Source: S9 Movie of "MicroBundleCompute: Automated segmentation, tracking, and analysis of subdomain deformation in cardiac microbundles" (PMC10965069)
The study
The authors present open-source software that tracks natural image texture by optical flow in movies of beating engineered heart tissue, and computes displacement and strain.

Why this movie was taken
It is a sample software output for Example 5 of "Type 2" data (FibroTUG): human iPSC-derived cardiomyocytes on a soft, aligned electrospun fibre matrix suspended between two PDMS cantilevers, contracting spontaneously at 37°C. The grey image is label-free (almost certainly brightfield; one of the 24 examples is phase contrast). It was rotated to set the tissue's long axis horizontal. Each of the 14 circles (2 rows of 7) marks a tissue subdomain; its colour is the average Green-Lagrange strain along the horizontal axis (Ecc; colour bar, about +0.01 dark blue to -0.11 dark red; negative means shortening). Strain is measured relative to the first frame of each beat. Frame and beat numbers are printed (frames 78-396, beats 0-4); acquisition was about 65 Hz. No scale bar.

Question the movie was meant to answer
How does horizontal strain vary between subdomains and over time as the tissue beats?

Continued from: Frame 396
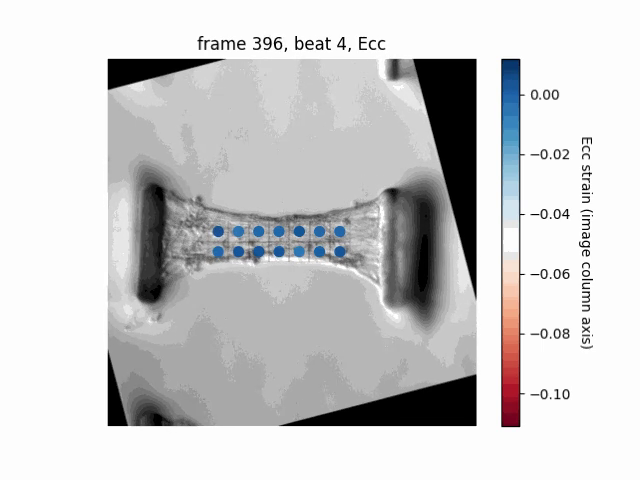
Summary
Human iPSC-derived cardiomyocytes on an aligned fibre matrix pulled two flexible cantilevers together about once per second without pacing, closing the gap by nearly 4% each time. Calcium release probably switched on cross-bridges throughout the strip, and the bent cantilevers and strained matrix helped re-length it as calcium fell. Five contractions began near frames 98, 162, 226, 290 and 354 (64 frames, or about 1 s, apart). Each reached peak shortening about 0.15-0.2 s after onset, lost most of it within the next 0.15 s or so, then eased through a slow tail of up to about 0.5 s.

The same lower-row, mid-span pair shortened most in every beat, to about -0.11 and -0.085. The region to its right was briefly lengthened at onset, then peaked late, while the second lower-row region from the left barely shortened or lengthened. Cells in series were therefore probably trading length, with strong regions stretching weaker or later ones. Regular timing and matching peaks suggest steady pacemaking and calcium cycling, neither of which was measured.

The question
The movie answers descriptively but only partly explains. Strain differed strongly between subdomains: near peak (frames 109-110, 236, 300, 364) it ranged from about zero or slight lengthening to -0.11, with the lower row averaging more shortening than the upper in beat 4. Over time, strain was flat in diastole (frames 148-161, 275-288), uneven during upstroke (166, 230, 294) and staggered in relaxation (180, 307, 370). The pattern repeated over five beats. Strain cannot separate cell strength, activation timing and matrix stiffness. Resetting the reference each beat hides residual strain and drift, and only the central strip was sampled. Edge tracking may still bias exact values in the lower row, but the visible motion of the tissue edges shows the same broad pattern.

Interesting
1. The region right of the strong pair lengthens first, then rises about 60 ms, peaks about 40 ms and relaxes about 30 ms after its neighbour. A simple activation delay would shift all three alike, so its cells may activate late, be mechanically held back, or both. The delay is well supported, its cause uncertain. Voltage or calcium imaging, repeated with myosin inhibited by blebbistatin, would separate electrical from mechanical delay.

2. The strongest region keeps about -0.01 of shortening when the cantilevers have largely recoiled, fading to about -0.005 or less by the next reference. This could be viscous matrix or slow cross-bridge detachment. Confidence is moderate that it is real, since it recurs but is small, and low about its cause. Calcium imaging, and stretching the tissue passively with myosin inhibited, would help.

3. Side-by-side regions differ sharply: in beat 3, the second lower-row region from the left lengthens while the one above shortens to about -0.06. The left half of the lower edge slides toward mid-span almost as a block while the upper edge opposite hardly moves near mid-span, so the strip may act as partly independent strands that shear past each other. Confidence is moderate that the contrast is real and low about its cause. Staining sarcomeres and connexin-43, mapping stiffness, and re-tracking with shifted subdomains would test this.

